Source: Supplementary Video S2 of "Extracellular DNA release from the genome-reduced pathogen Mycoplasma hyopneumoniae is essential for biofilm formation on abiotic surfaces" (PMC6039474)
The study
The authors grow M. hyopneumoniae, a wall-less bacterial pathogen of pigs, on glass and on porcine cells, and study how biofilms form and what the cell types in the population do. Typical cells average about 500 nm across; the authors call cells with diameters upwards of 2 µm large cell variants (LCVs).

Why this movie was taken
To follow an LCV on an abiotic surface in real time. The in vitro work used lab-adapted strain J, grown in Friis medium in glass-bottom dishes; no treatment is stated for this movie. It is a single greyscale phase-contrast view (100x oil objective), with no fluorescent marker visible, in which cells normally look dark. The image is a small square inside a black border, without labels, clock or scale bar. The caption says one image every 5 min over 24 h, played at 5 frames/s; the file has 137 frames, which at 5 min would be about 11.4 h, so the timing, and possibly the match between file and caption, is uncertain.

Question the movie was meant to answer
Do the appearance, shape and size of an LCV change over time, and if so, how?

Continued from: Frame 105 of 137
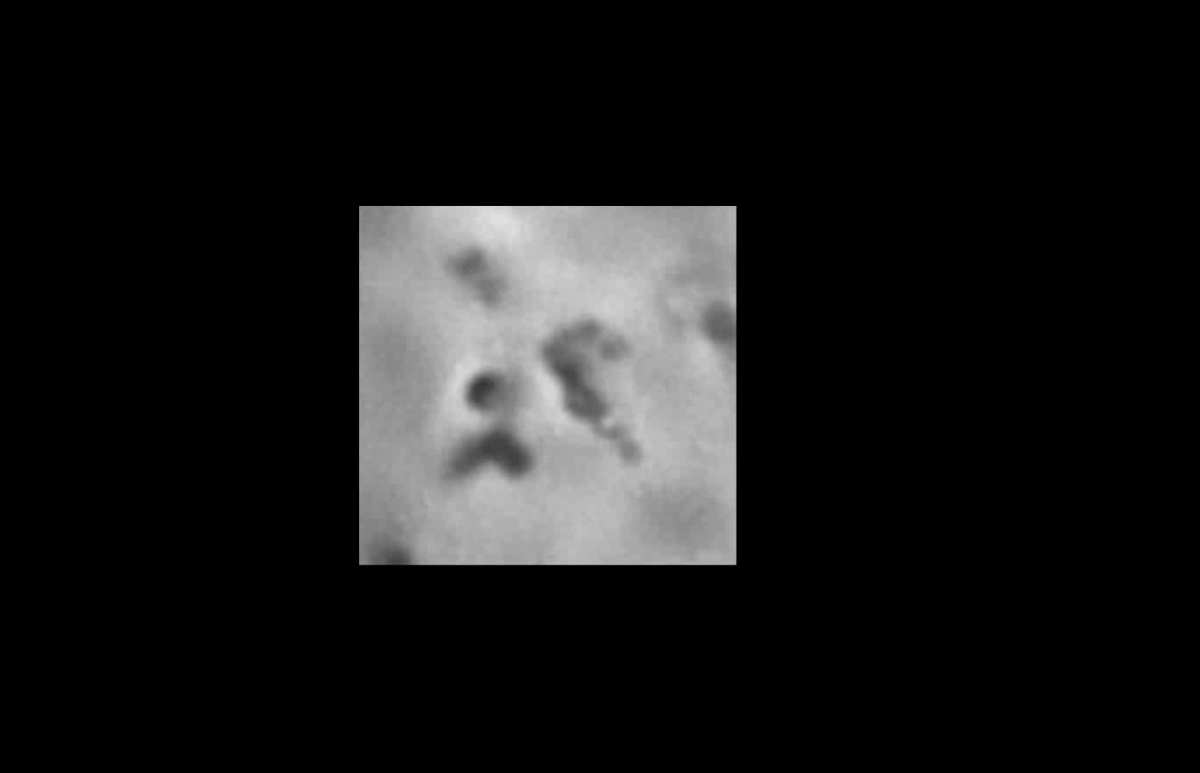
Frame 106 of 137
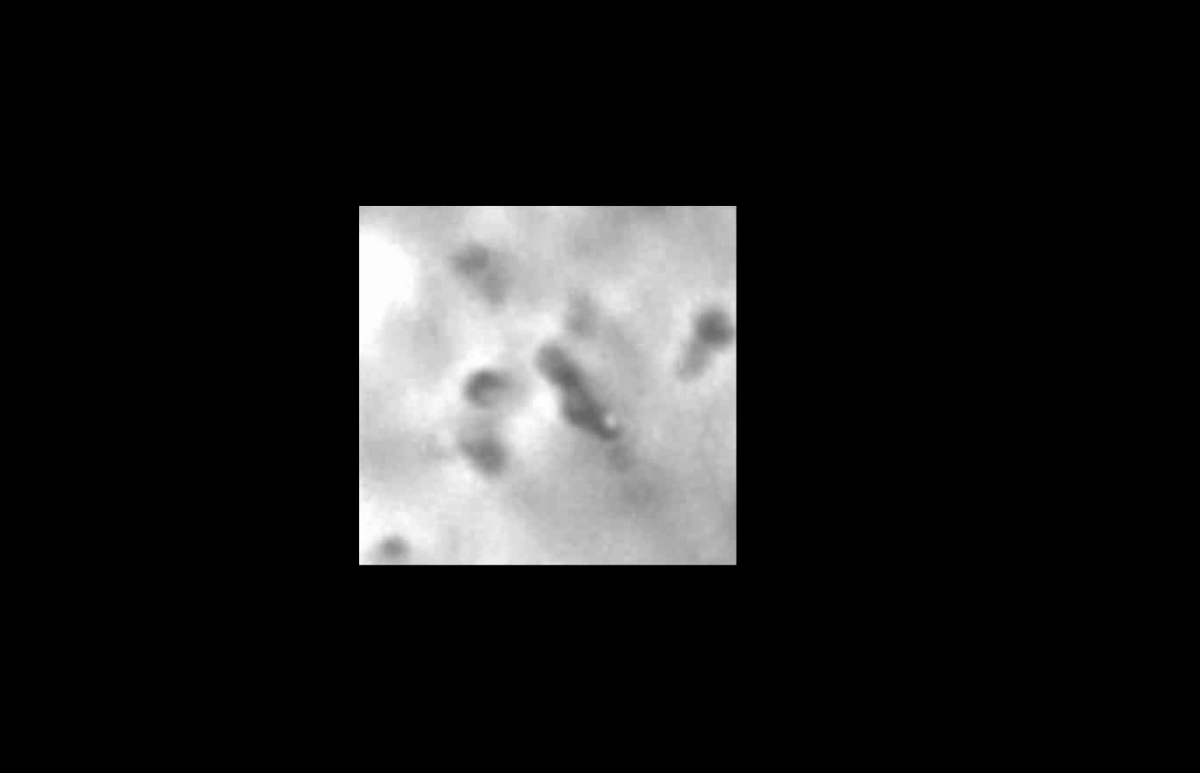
The former LCV's middle stays anchored while its flexible ends move again, so the hook of one frame ago was a passing posture, not a stable shape. The upper arm has swung away from its fold, and only a blurred body remains beyond the lobe, across a pale gap. A thin or lifted neck probably still links them, but detachment is possible. The body beyond the granule also fades while staying in line with the chain, which fits tilting out of focus better than pinching off. The field has brightened sharply, so paleness alone is not evidence of lysis.

The microcolony's bent cells lose their V shape and look like one compact body, probably turned partly end-on. Its round cell shows a pale centre although those cells do not cover it, which weakens my overlap explanation and favours focus or internal structure. The distant arrival now appears as a round cell with an elongated partner or extension.

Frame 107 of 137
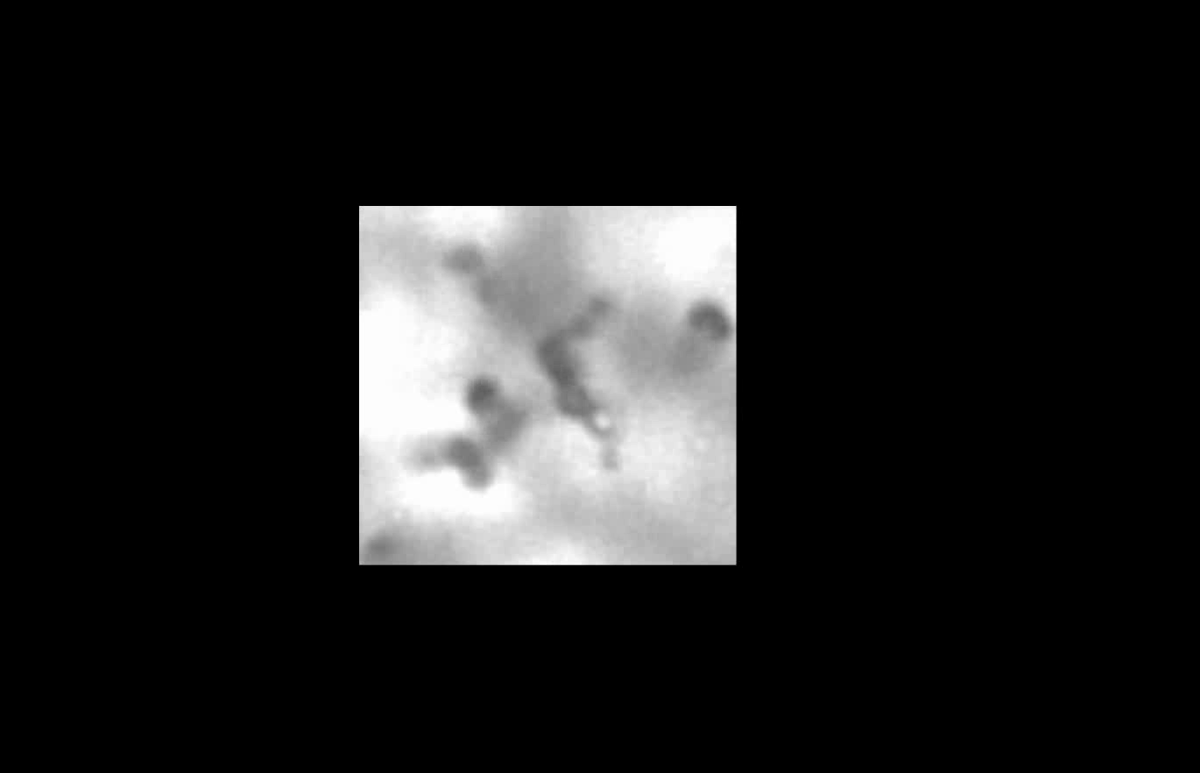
The former LCV still holds its upper arm: two beads reappear in a continuous line from the lobe tip, angled sharply away from the body. The gap one frame ago was therefore probably a neck tilted out of focus, and the detachment I considered looks unlikely. The body beyond the granule also sharpens on a narrow neck, now bent slightly off the chain's axis, so it too had tilted rather than pinched off.

The cell now looks like a string of unequal swellings joined by thin necks. Slack membrane drawn into tubes could bead this way, but a chain of adhering or incompletely divided cells would look similar. The stretch beside the granule is thinner and paler, perhaps from cytoplasm withdrawing into the lobe or from a slight turn; one frame cannot decide.

The microcolony's bent cells spread apart again, and its round cell loses its pale centre just as the distant round cell gains one. That favours focus over a lasting vacuole in either.

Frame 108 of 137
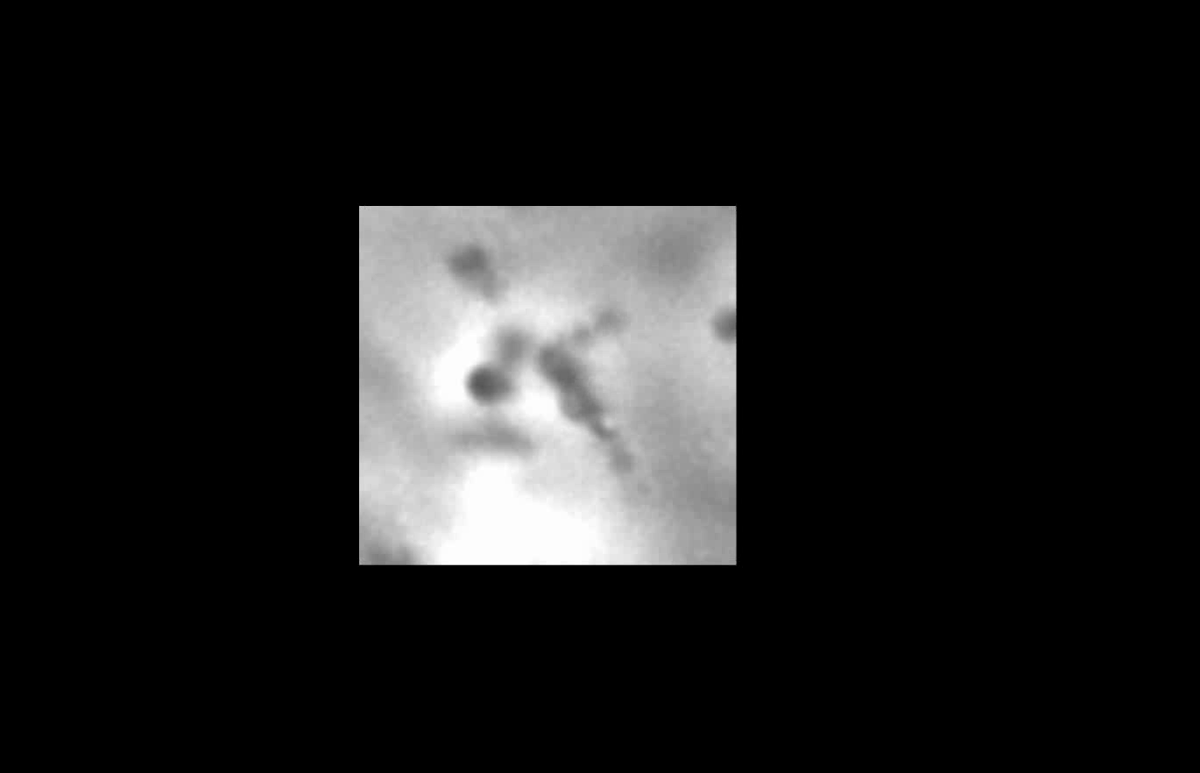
The former LCV's lower half straightens into a tapered spindle while its upper lobe stays put. The stretch beside the granule is darker again, and the end body beyond it looks longer and lies back in line. Such a quick return favours a turn or focus change over the cytoplasm withdrawal I suggested one frame ago. The waist is also much less distinct, which is opposite to what progressive constriction before division would show, although rotation could hide it.

The upper arm keeps nearly the same angle, but its beads fade and the link between them looks thinner. It has probably lifted slightly; no bead has clearly detached.

In the microcolony, the round cell stays near its place, supporting its role as anchor. A blurred body now lies between it and the LCV's upper lobe, while only a faint band remains below; the bent cells have probably swung across or left focus. The distant round cell drifts toward the edge of view, as expected for a loosely held cell.

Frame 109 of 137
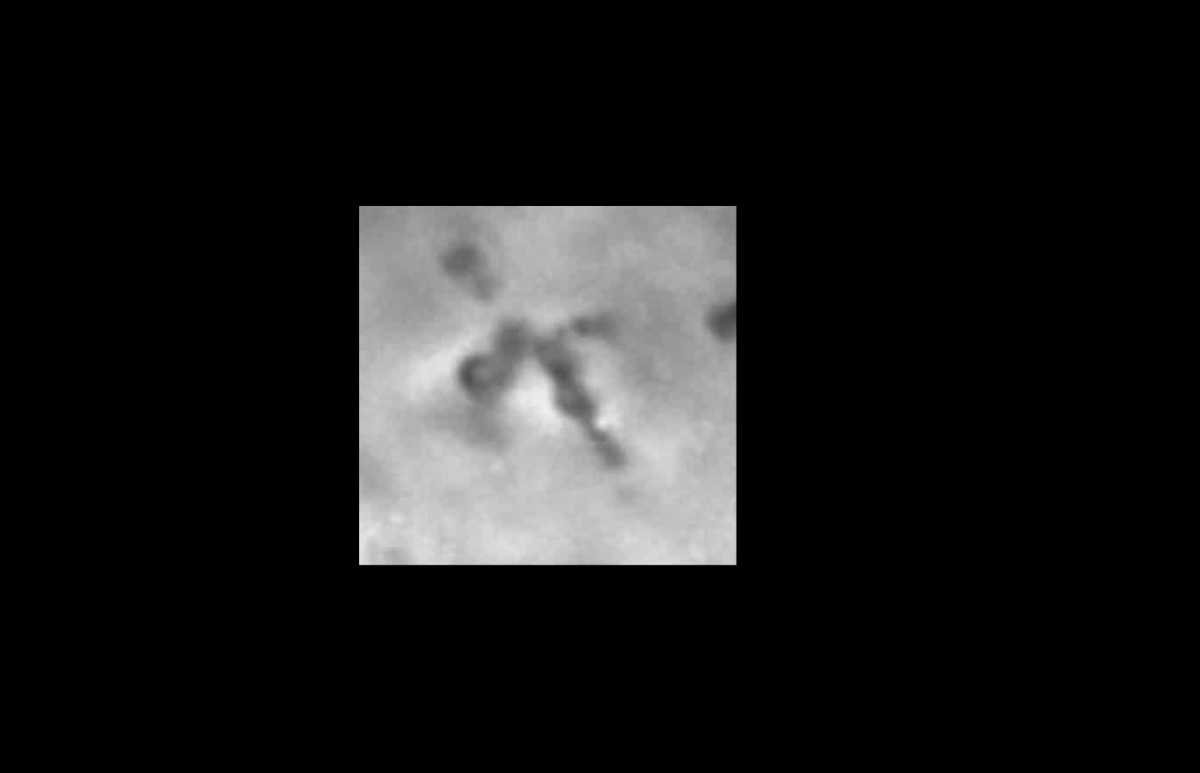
The former LCV keeps its connected, beaded form, and its waist is visible again between the two main lobes. Its loss one frame ago was therefore probably rotation or focus, and the return does not show new constriction toward division. The end body beyond the granule darkens and shortens on its narrow neck, as expected if it tilted back toward focus. A faint spot lies farther out in both frames; it could be another bead on an unseen tether, a vesicle or debris.

The upper arm swings at its thin base, and its two beads now look like one elongated body. Overlap or a turn could hide the gap, so bead fusion is not established.

The microcolony's blurred body sharpens into a near-continuous link from its round cell toward the LCV's upper lobe, though contact is uncertain. The round cell's pale centre returns as nearby structures sharpen, again favouring focus over a new vacuole. Most cells shift together slightly, so that displacement is not independent movement.

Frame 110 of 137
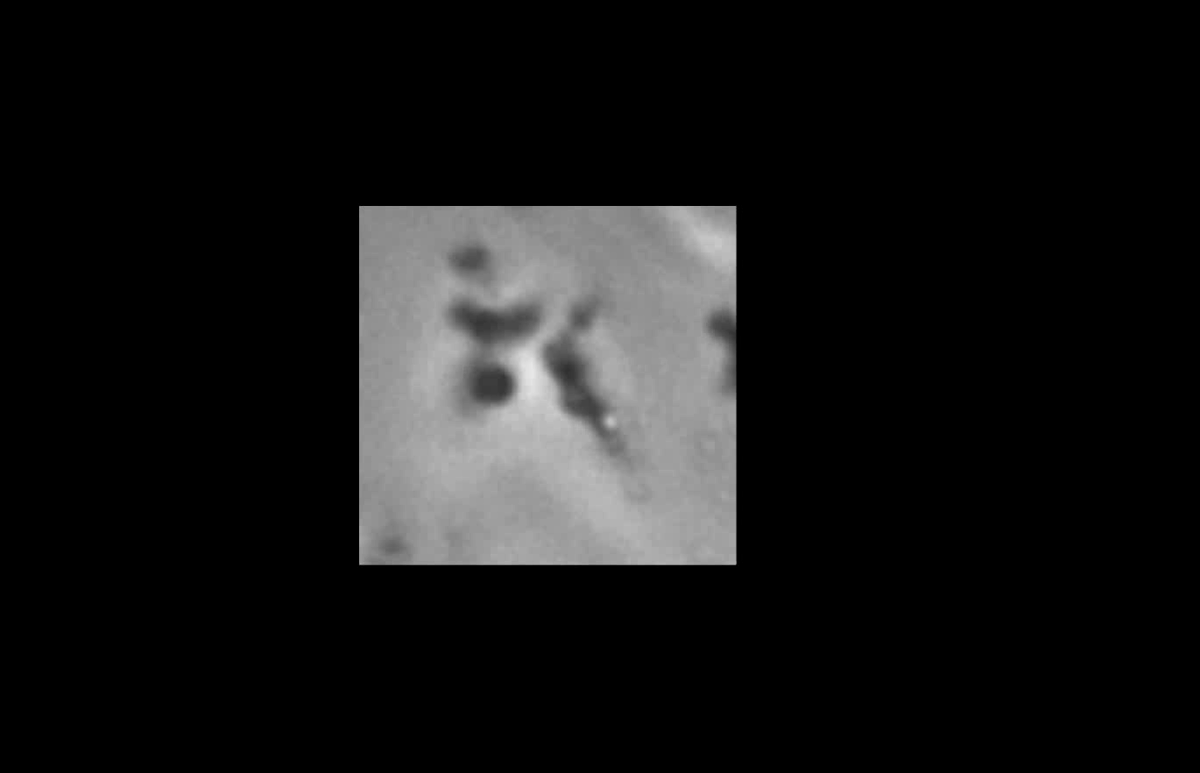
The former LCV stays joined end to end while its upper arm swings nearly into line with the body, pivoting again at its base. One compact bead remains clear and the outer part is faint, so the arm has probably tilted; shortening is not shown. The two main lobes keep their form. The end body beyond the granule pales and narrows but stays attached, again more like tilting than pinching off.

The microcolony's link toward the LCV was passing contact or overlap, not fusion: its bent cells now form a dark crescent beyond the round cell, separated from the LCV by a clear gap. The round cell is evenly dense, so its pale centre was not a lasting vacuole. Focus probably explains it, as the granule also sharpens to a point, though the departing cells could have contributed.

The faint spot beyond the end body now looks like a pale ring, and a similar ring lies apart from any cell. That favours debris or an out-of-focus vesicle over the tethered bead I considered.

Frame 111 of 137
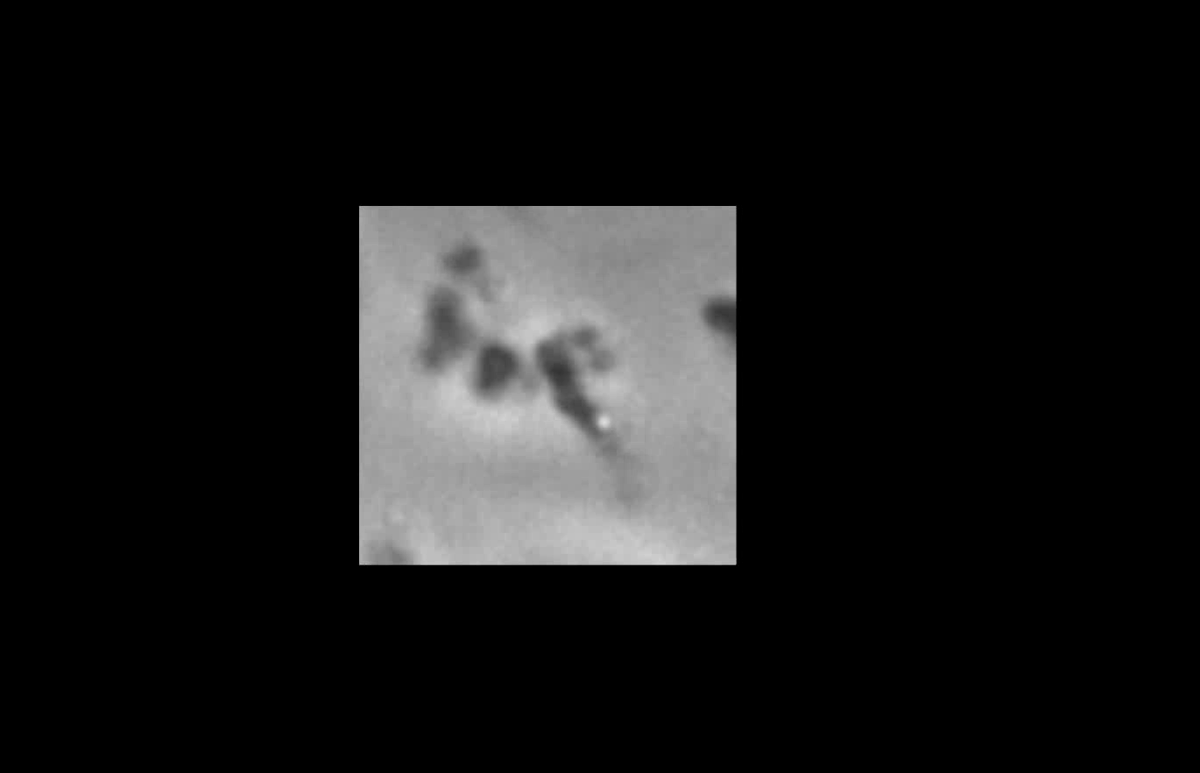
The former LCV's upper arm folds back along the body into a hook again, pivoting at its thin base while the main lobes keep their place. Both beads are distinct once more, so the outer one had tilted out of focus, and the possible bead fusion I raised two frames ago is now unlikely. Repeated folding within one frame fits a passive, flexible tether moved by Brownian motion or flow.

Beyond the granule, the end body stays pale, but a faint strand now appears to run from it to a blurred body where the pale ring lay. This revives the tethered bead I had set aside in favour of debris, though blur could join separate objects.

The microcolony's bent cells swing about a quarter turn to the side away from the LCV. Their round cell shifts too and looks wedge-shaped, so it is not a rigid anchor. Its soft membrane may be pulled by adhesion, or it may overlap another cell. A faint body lies between it and the LCV, without visible fusion.

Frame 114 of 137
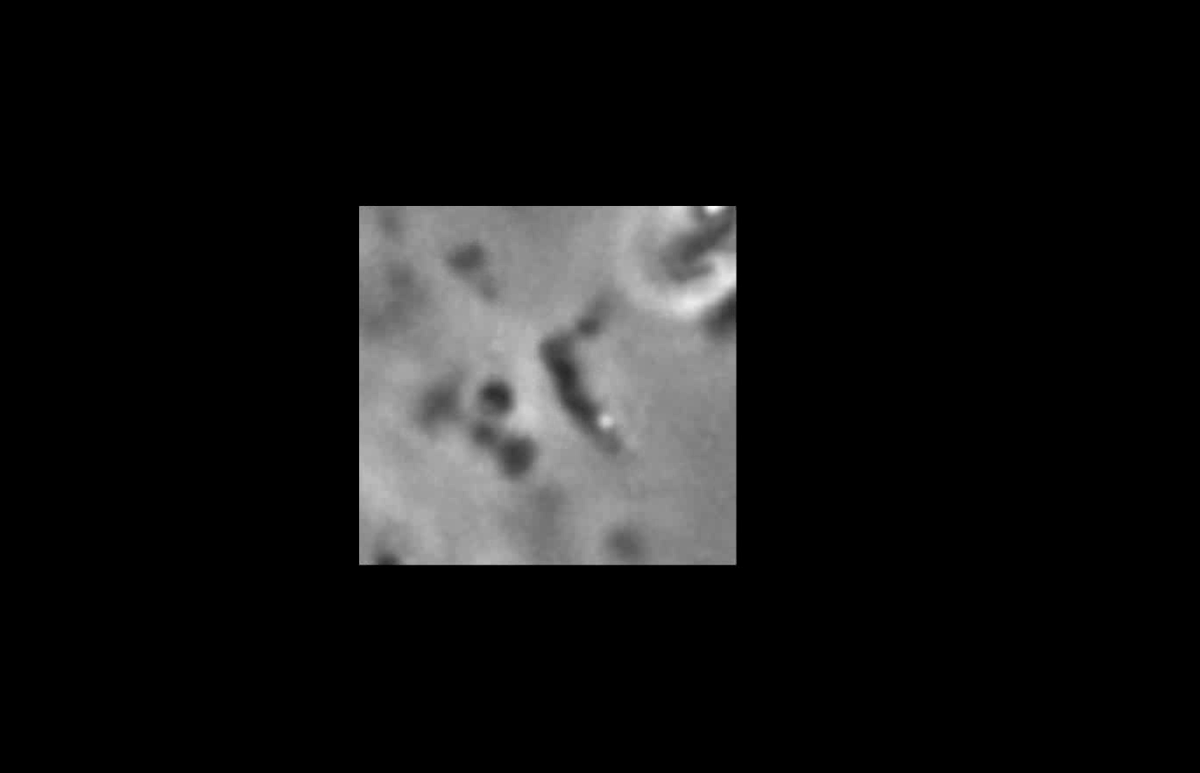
The former LCV keeps its anchored, elongated body while its upper arm opens out of the hook within one frame, then makes only small swings. Its inner bead stays linked to the lobe as the outer one blurs, again fitting a flexible tether. The waist smooths until the body resembles a bent spindle; a turn could hide it, but nothing suggests advancing division. The end body beyond the granule darkens and remains attached, with no visible strand to anything farther out, which weakens the tethered bead I revived at frame 111.

The microcolony rearranges abruptly in the last frame. Its round cell gives way to a smaller round body beside a small cell joined to another round one. A blurred tail already lay below the round cell, so swinging and refocusing probably revealed existing cells. Division could also give smaller bodies, but none is seen pinching off, and I cannot tell which is the original.

A large, haloed, out-of-focus object arrives nearby, probably a drifting aggregate or debris, and several blurred bodies also appear. Arrival from the medium is likelier than local growth.

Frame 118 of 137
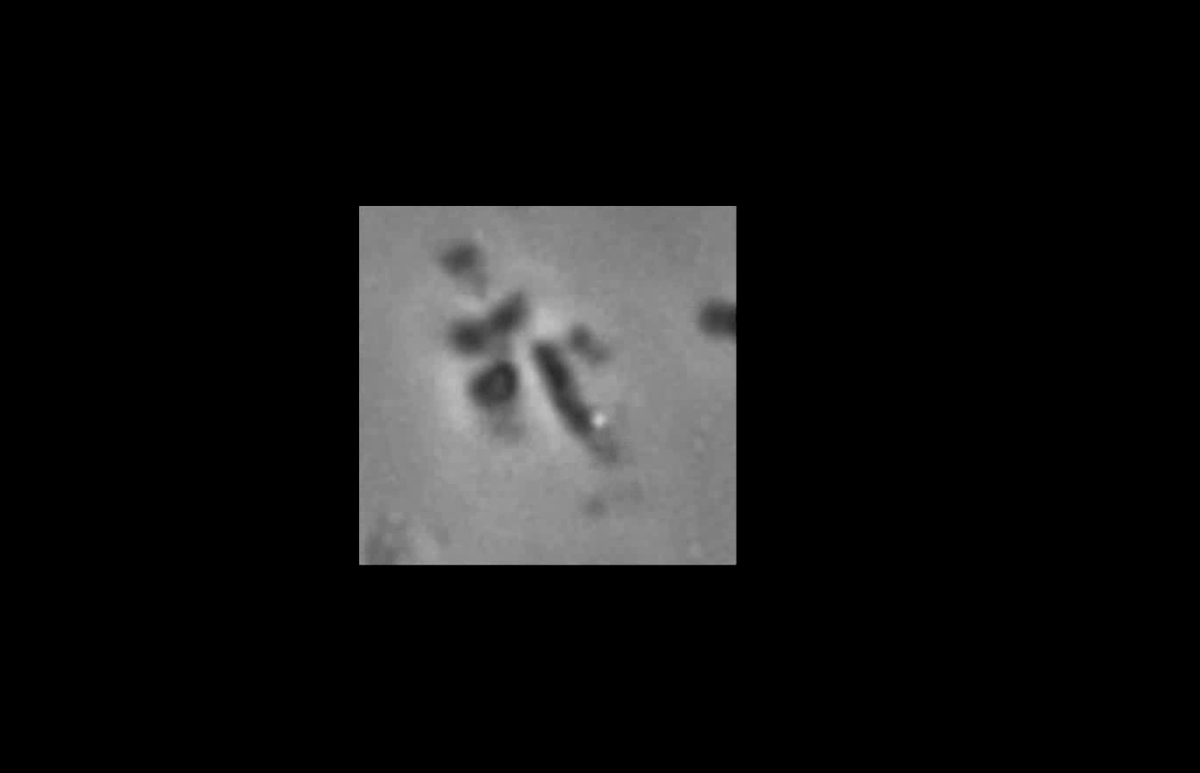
The former LCV's body straightens from a bent spindle into a nearly smooth rod, its granule end still anchored. No waist is visible, so progressive constriction toward division looks still less likely, although rotation could hide one. Its two-bead arm swings level with the lobe tip, folds against the body, reopens, then drops to lie beside it. The current frame shows a pale gap at the arm's base and no shoulder on the lobe, so the neck may have broken; a similar gap at frame 106 proved temporary. The end body stays attached but pale.

The microcolony's round cell is broad again, which makes the division I considered one note ago unlikely. Its pale centre now lasts four frames and ends inside a closed dense rim, reviving a dimple or vacuole over focus alone. A joined pair appears beside it as the blurred neighbour vanishes, probably by swinging into focus. The haloed object leaves within one frame, confirming that it was drifting.

